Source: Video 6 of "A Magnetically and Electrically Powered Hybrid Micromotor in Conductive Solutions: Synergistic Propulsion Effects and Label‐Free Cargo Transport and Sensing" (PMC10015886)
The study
The authors use a Janus particle, a green-fluorescent polystyrene sphere (27 µm) with one half coated in Cr, Ni and Au, as a micromotor. A rotating external magnet rolls and steers it, while an AC electric field produces dielectrophoretic forces on nearby cargo, in fairly conductive solutions.

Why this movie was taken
To compare how the micromotor handles human leukaemia K562 cells in different states. Three greyscale panels, side by side: left, cell treated with 0.5 µM doxorubicin (early apoptosis); middle, viable cell; right, cell treated with 5 µM doxorubicin (late apoptosis). Doxorubicin treatment was 18 h. The medium is 10% PBS, 90% 300 mM sucrose; the field is 100 kHz, 20 V. The bright half of the large sphere is polystyrene, the dark half is metal-coated; the smaller round object beside it is the cell. The thin line is the cell's trajectory. The printed clock runs 00:00 to 00:08 (apparently min:s). Scale bar 25 µm. The magnet's rotation speed is not stated for this movie.

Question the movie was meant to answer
How does each type of cell move with the micromotor under the same electric field, and does this differ with cell state?

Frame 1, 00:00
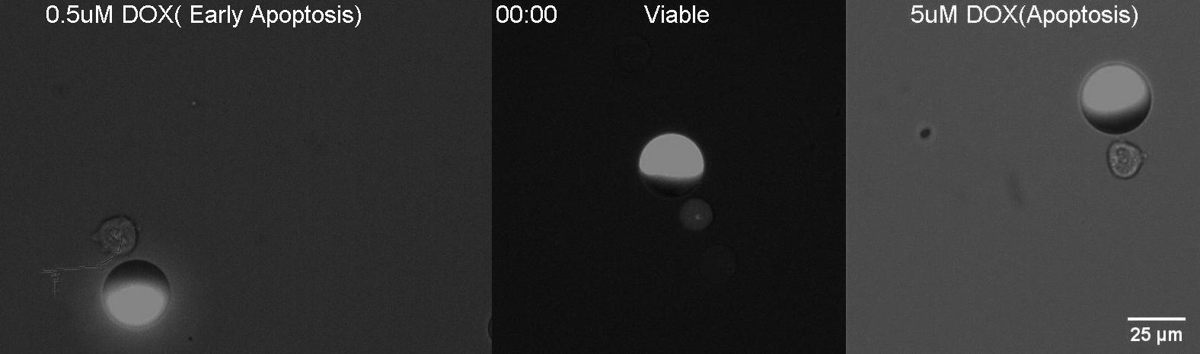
Each K562 leukaemia cell is paired with a micromotor that rolls under a rotating magnet, and its hold on the cell depends on the cell's own electrical structure. An intact plasma membrane acts as a thin insulator around a salty, conducting cytoplasm. In an AC field, the cell therefore polarises differently from the medium and is drawn toward strong field (positive dielectrophoresis) or pushed toward weak field (negative). The metal-coated hemisphere distorts the field and creates such gradients.

In other work, cytoplasmic conductivity falls severalfold as ions are lost during apoptosis (PMC6292909); membrane folding, hence capacitance, and leakiness may change too. At a fixed 100 kHz, these changes could weaken or reverse the force. The experiment asks whether this alters how a cell travels with the motor.

All three cells now sit beside the metal half of their motors, but one frame cannot show whether they are held there; the 5 µM cell has about 5 µm of clear fluid between it and its motor. The viable cell is round and smooth-edged, about 13-15 µm across. It shows mainly by its own glow, probably a live-cell stain, so its surface cannot be compared with the others. The early-apoptotic cell is granular and rough-edged, and the 5 µM cell is irregular with a small protrusion, probably blebbing. The early-apoptotic cell already carries a track that ends inside it, with a straight run and then an outward turn, so it had been moving before this clip began.

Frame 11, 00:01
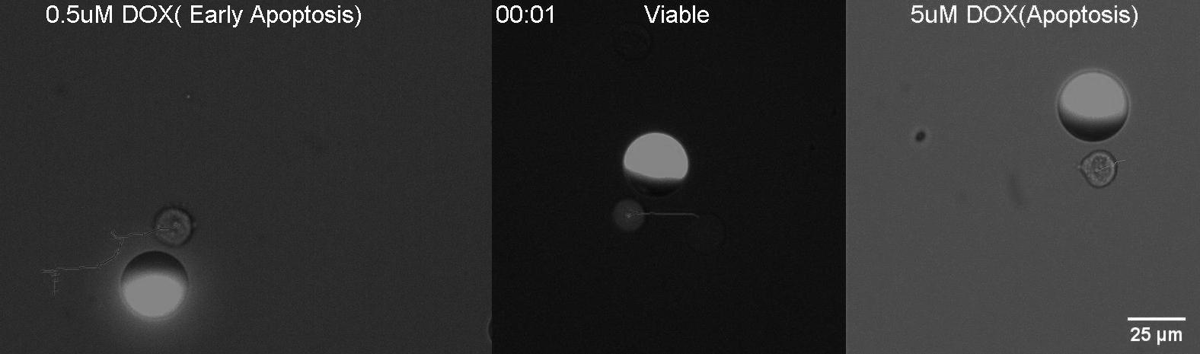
The viable and early-apoptotic cells are being swept past their motors' metal half, whereas the 5 µM cell simply keeps pace. In about a second, the viable cell travels roughly 30 µm while its motor rolls only 7 µm the same way, so it passes from trailing to leading. The early-apoptotic cell similarly covers about 25 µm against its motor's 8 µm. The 5 µM cell moves about 12 µm against its motor's 10 µm, and their clear gap of 5-6 µm hardly changes, so it travels without visible contact. Its protrusion faces backward at first and one faces forward a second later, so it has probably turned about halfway over.

The edge of each metal cap wobbles about three times per second. If each wobble is one turn, the motor spins far faster than its advance requires, since a 27 µm sphere rolling without slip at this speed would turn once in about 10 s. Such slipping would stir the fluid strongly. The overtaking cells are probably carried around the metal half by this flow, forward where they are level with the sphere's upper part. The viable cell's edge softens midway, consistent with its height changing. Dielectrophoresis may keep the cells close, but one pass cannot separate electrical holding from flow, nor does the late cell's co-movement prove attraction.

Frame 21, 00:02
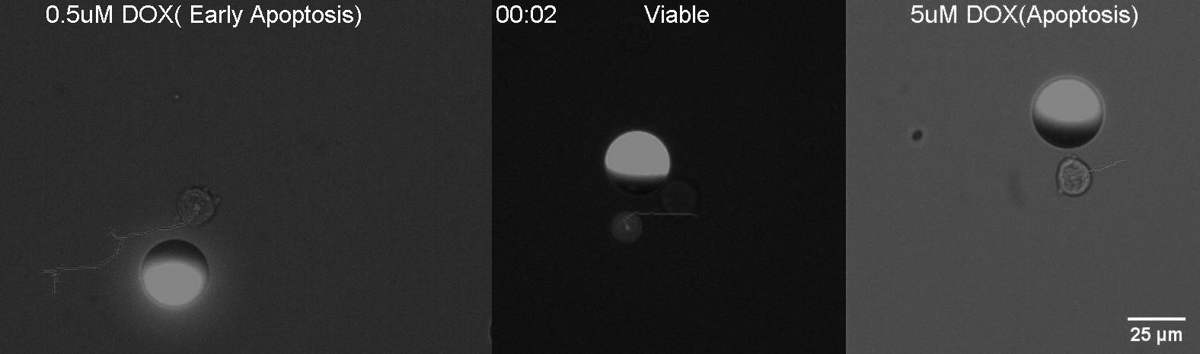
The late-apoptotic cell is the only labelled cell still travelling at a fixed spacing. It covers about 11-12 µm with its motor and keeps its place beside the metal half, which makes coupling more likely, though dragged flow could still do this. The viable cell's fast sweep has ended. It drifts only about 5 µm, mostly outward, while its motor rolls 8 µm and catches up, widening their gap by about 3 µm. The early-apoptotic cell still moves forward but slows late in the interval, and its gap widens by about 4 µm as its outline fades, perhaps from a change in height.

Steady attraction to the metal would not by itself open these gaps. A negative dielectrophoretic push or outward flow from the rolling sphere probably contributes.

In the viable panel, a faint second cell of unknown state travels about 20 µm to the trailing edge of the same motor's metal half, outpacing the motor. Flow or attraction could draw it in, so neighbouring cells need not respond alike, and contact between them is not seen.

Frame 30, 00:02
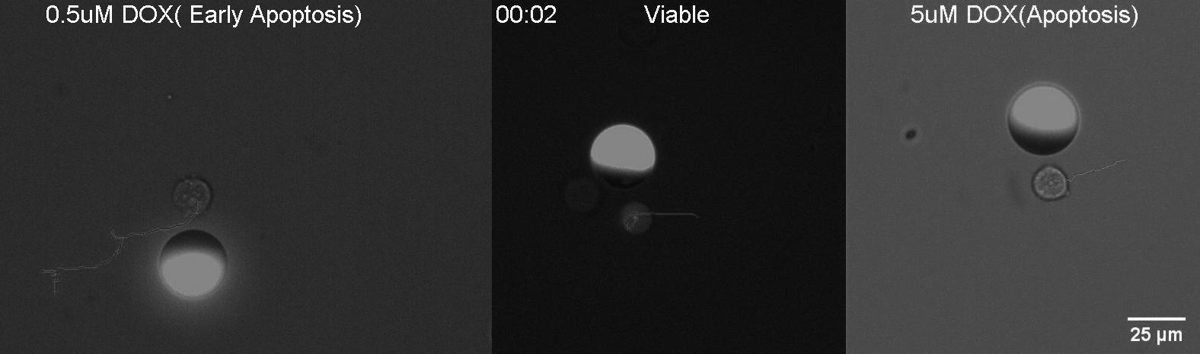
The viable panel now shows circulation around the metal half. The faint second cell sweeps about 43 µm forward in under a second, passing beside or over the metal pole and emerging ahead of the motor, as the labelled cell did earlier. Meanwhile the labelled cell moves about 5 µm backward and slightly inward while its motor rolls 6 µm forward. Passive settling would not reverse it, so fluid stirred by the rolling sphere probably carries cells forward at one height and back at another.

The early-apoptotic cell also stops advancing, edging backward and outward as its motor rolls 8-9 µm and draws level. Both gaps have stopped widening, which weakens the earlier suggestion of a steady outward push.

The late-apoptotic cell still matches its motor's 11 µm at fixed spacing. Its outline turns from irregular to round, probably because it tumbles and hides its protrusion, so the coupling does not fix its orientation.

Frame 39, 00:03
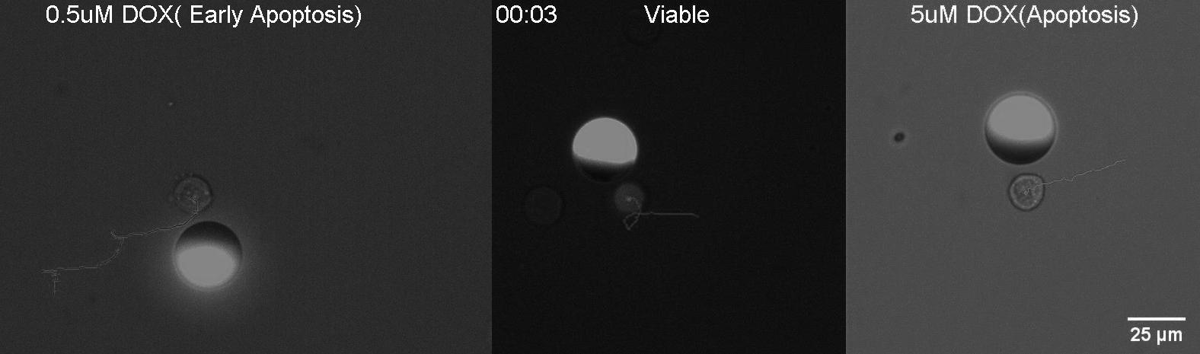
The labelled viable cell is circulating beside the metal half rather than riding with the motor. It moves about 9 µm, mostly inward, with a slight backward drift at first and then a forward turn as it nears the metal, and its track has become a small loop. The gap closes by about 3 µm. Recirculating flow would explain the late turn; positive dielectrophoresis could add to the inward pull. Meanwhile the faint second cell is expelled ahead and outward, travelling about 17 µm and slowing as its gap widens by roughly 11 µm. Attraction therefore does not capture every cell passing this pole.

The early-apoptotic cell hardly moves while its motor rolls about 8 µm, steering closer and passing it. The cell now trails, with no sign of being towed or strongly repelled.

The late-apoptotic cell again matches its motor's 10-11 µm, holding nearly the same offset. Its outline becomes angular again, supporting tumbling rather than loss of the protrusion.

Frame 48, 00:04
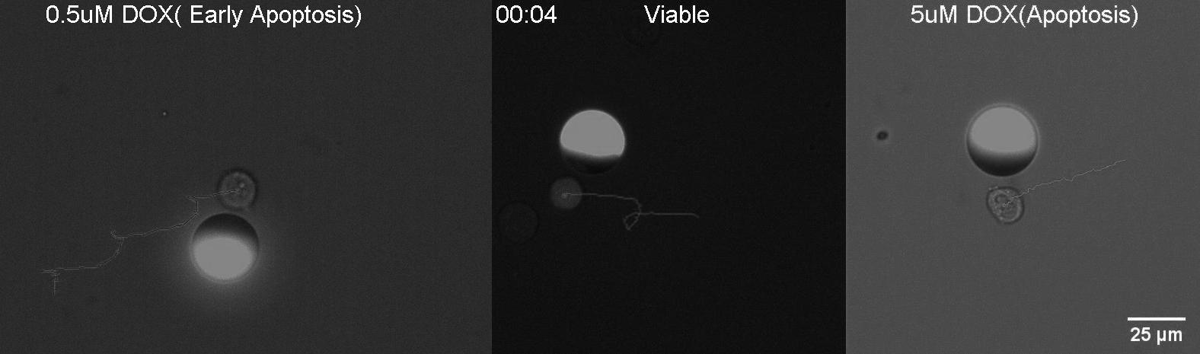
The viable and early-apoptotic cells are both swept past their motors' metal half a second time, so their motion is a repeating cycle rather than a single encounter. The viable cell runs about 26-28 µm while its motor rolls 6 µm, fastest at first and slowing once it leads. Its blur while closest to the metal and clearer outline afterward suggest a change in height, as in the earlier pass. The early-apoptotic cell starts almost still, then accelerates to cover about 20 µm against its motor's 8 µm, so its stall was a pause before being picked up again.

Recirculating flow around the rolling sphere probably drives these passes, with an electrical force perhaps helping return cells to it. The faint second viable cell nevertheless moves farther outward, its distance growing by about 11 µm.

The late-apoptotic cell still matches its motor's 10 µm at steady spacing while its outline turns round, then angular, fitting continued tumbling. Its transport differs clearly, but altered membrane polarisation remains an inference.

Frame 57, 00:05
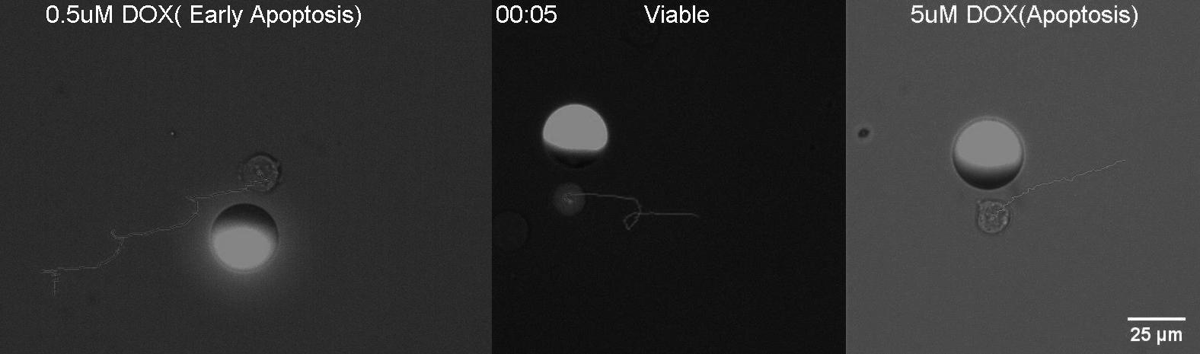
The viable and early-apoptotic cells have reached the slow phase of their cycle again, repeating what followed the first sweep. The viable cell shifts only about 3 µm, first outward and then slightly backward, while its motor rolls 8 µm and draws nearly level. The early-apoptotic cell advances about 12 µm, mostly early on, then slows, and its gap widens by about 3 µm as its outline softens, again consistent with a height change. Each cell has probably been released into slower fluid outside the rolling sphere's strongest flow, though an outward electrical push is possible. The faint second viable cell still edges ahead and outward, but its distance from the motor grows only about 2 µm, so its expulsion is fading.

The late-apoptotic cell stays with its motor, each moving about 8 µm at nearly constant spacing as the cell keeps tumbling. Its outline, crisp during the first four seconds, now also fades markedly, so it has probably changed height too. A distant particle moves about as far but in a different direction, whereas the cell follows the motor's slanting path. Background drift alone therefore does not explain its transport, strengthening the case for local coupling, electrical or hydrodynamic.

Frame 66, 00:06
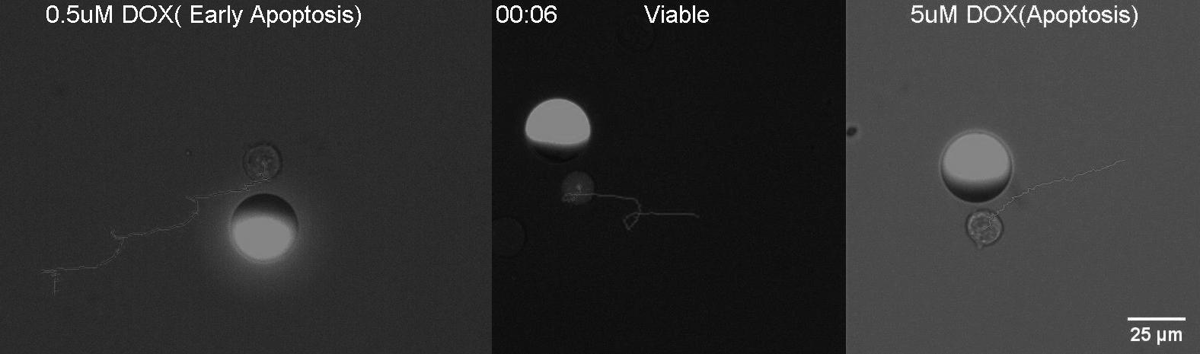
The viable and early-apoptotic cells are in the return part of their cycles, where the motor overtakes the cell. The viable cell first hovers, leaving a small knot in its track, then drifts about 6 µm backward and inward while its motor rolls 7-8 µm forward, so it now trails. This repeats its earlier reversal, supporting recirculating flow, although positive dielectrophoresis could add to the inward motion. The faint second viable cell barely moves and is not being drawn back.

The early-apoptotic cell stops advancing as its motor rolls about 10 µm and draws level. The motor also steers toward it, yet the cell shifts about 5 µm sideways and their spacing hardly changes. Displaced fluid or a weak repulsion could produce this; net attraction would be expected to close the gap.

The late-apoptotic cell still travels along its motor's slanting path, about 5-6 µm against 8 µm, with their spacing shrinking by about 1 µm. Its protrusion turns outward, so it remains coupled but free to slip slightly and tumble.

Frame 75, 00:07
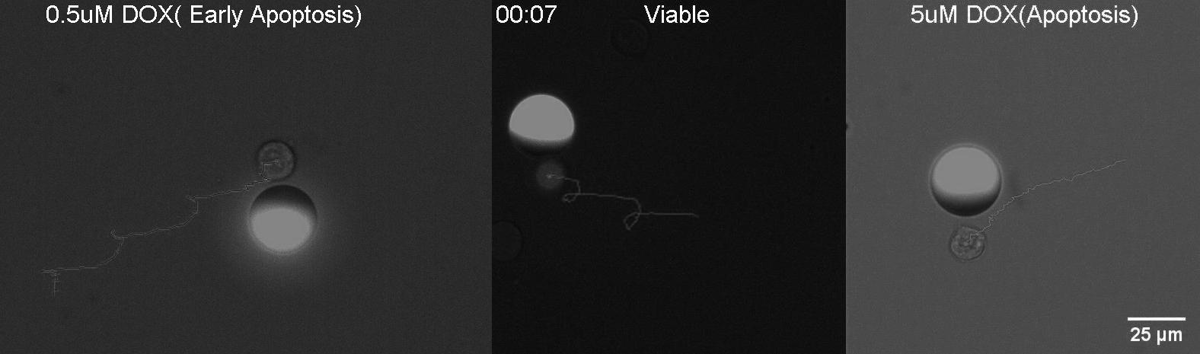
The viable and early-apoptotic cells are entering their third forward pass, so both are repeatedly recirculated past the metal pole rather than held there. The viable cell first moves inward, then turns forward and speeds up near the metal, covering about 13 µm net against its motor's 7 µm. It still trails, but the gap shrinks by 4-5 µm and its outline softens, fitting another height change. The order suggests forward-moving fluid takes over once the cell is close; positive dielectrophoresis may assist its return.

The early-apoptotic cell waits, then surges late, moving about 6 µm as its motor rolls 9 µm and steers inward. This time the gap closes by 3-4 µm without the cell shifting aside, which argues against strong steady repulsion.

The late-apoptotic cell regains its slight lag, moving about 10 µm against its motor's 8 µm at nearly constant spacing. Because this motor now heads partly toward the cell, displaced fluid could push it along, so co-movement here is weaker evidence of attraction.

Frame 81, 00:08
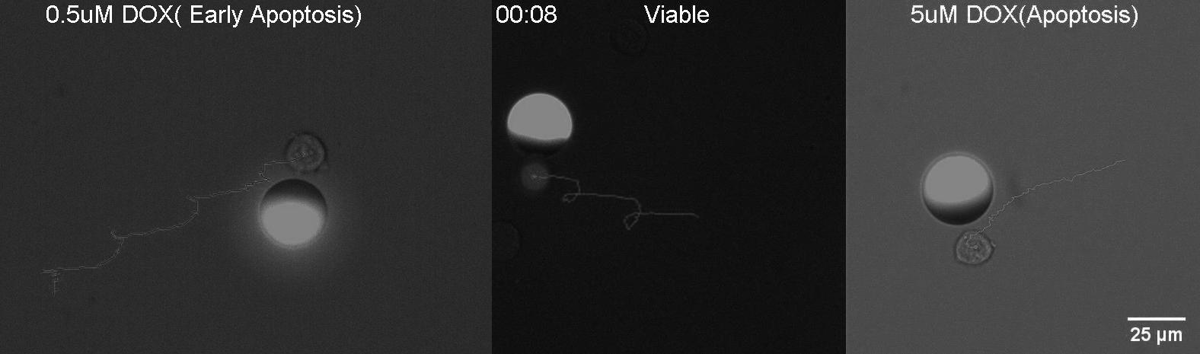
The viable and early-apoptotic cells draw past their motors' metal half for a third time. The early-apoptotic cell moves steadily, covering about 13 µm against its motor's 5 µm and taking the lead. The viable cell only just gets ahead, moving about 7 µm at roughly a quarter of its earlier peak speed, while its motor advances just 1 µm. Translation of the motor therefore cannot be what carries it. This motor's cap also wobbles more slowly now, so either its rotation has been reduced or this panel is replayed differently. A slower spin giving a slower pass would fit fluid dragged by the turning surface, but the movie does not settle which.

The late-apoptotic cell now breaks its co-movement. As its motor advances about 5 µm, partly toward it, the cell moves about 4 µm outward and backward and ends up trailing by some 7 µm. Their centre spacing stays near 27 µm with clear fluid between them, so the cell slips around the metal half without touching it. Its outline is faint again for most of this slip, suggesting a height change. It resembles the slow, backward phase of the other two cells, so it may be starting a circuit of its own. A displacing push or local flow could do this.

Overall, the first two cells circulate and the late cell mostly travels alongside. With one labelled cell per state and differing motor paths, altered membrane polarisation is plausible but unproven.

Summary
A K562 cell near a rolling Janus micromotor experiences dragged fluid and, through its membrane and conducting cytoplasm, dielectrophoretic force. Forces were not measured separately here. All three labelled cells stay near their motors' metal half and travel roughly 70-90 µm net from 00:00 to 00:08, while the motors roll about 60-80 µm. The metal caps wobble about three times per second, which suggests that the motors spin much faster than their slow advance requires and so stir the fluid strongly.

The viable and early-apoptotic cells move in cycles of about 3-4 s. They sweep ahead of the motor (around 00:01, 00:04 and 00:08), then slow while it catches up (00:02-00:03 and 00:05-00:06). Both pass forward close to the metal and fall back farther out, with their outlines changing in step, as expected if they rise and sink around the motor's rotation axis. The viable cell also moves backward, leaving loops, whereas the early-apoptotic track is mostly stepped. Rotation-driven recirculation probably carries them, with electrical force possibly helping to keep them close.

The late-apoptotic cell follows a nearly straight path beside its motor, with 5-6 µm of clear fluid between them throughout. Its shape recurs about every 2.3 s, so it is probably tumbling. Its outline fades around 00:05 and again near 00:07-00:08, when it slips backward, so it was coupled but neither stuck on nor rigidly held.

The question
The movie answers partly. All labelled cells are transported, but in different ways. The viable cell loops, the early-apoptotic cell advances in steps, and the late-apoptotic cell co-moves smoothly until it slips near the end. The tracks at 00:04 and 00:08 show this best, and the changing lead at 00:02, 00:04 and 00:06 shows the viable cycle. Late apoptosis therefore looks different, while viable and early-apoptotic cells behave more alike. In the paper's Video 7, an intact K562 cell at 100 kHz, in a medium with twice the PBS, sits against the metal half; none of the three cells here stays in such contact. In a field-off clip of Video 5, in the same medium as here, a membrane-damaged K562 cell still moves along with and around a rolling motor for many seconds before being left behind, so co-movement alone does not demonstrate electrical trapping. One labelled cell per state, different motor paths and no matched field-off control prevent attributing the differences to dielectrophoresis, or determining its sign. Altered membrane capacitance or leakiness remains a plausible cause.

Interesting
1. A faint second cell in the viable panel passes the metal pole near 00:02, then is left away from the motor by 00:04-00:08, while the labelled cell keeps returning. It shows a dark rim with little glow, unlike the bright labelled cell. In Video 7 intact cells are brightly stained, so this one may hold less live-cell dye, though viability is not shown. Height, size or viability may set who is retained. I am confident of the different paths, not the cause. Track many cells in three dimensions with viability dyes.

2. Both drug-treated cells (roughly 16-17 µm) look larger than the labelled viable cell (13-15 µm), but that cell is outlined by its glow and the others by a dark rim. The faint neighbour in the viable panel, judged by its rim, is about 18 µm, so no drug effect on size is shown. Low-dose doxorubicin over several days does enlarge K562 cells and arrest them in G2/M (PMC3350486), and size strongly affects dielectrophoretic force. Measure volume, DNA content and annexin V/propidium iodide, then compare size-matched cells.

3. The late-apoptotic cell's protrusion changes position and visibility, notably at 00:00 and 00:06, and the whole outline repeats every 2-3 s. Tumbling of a probable bleb in the motor's flow is therefore likelier than shape change. Its irregular surface might alter drag or polarisation. Image membrane-labelled cells at high speed, with the field on and off.

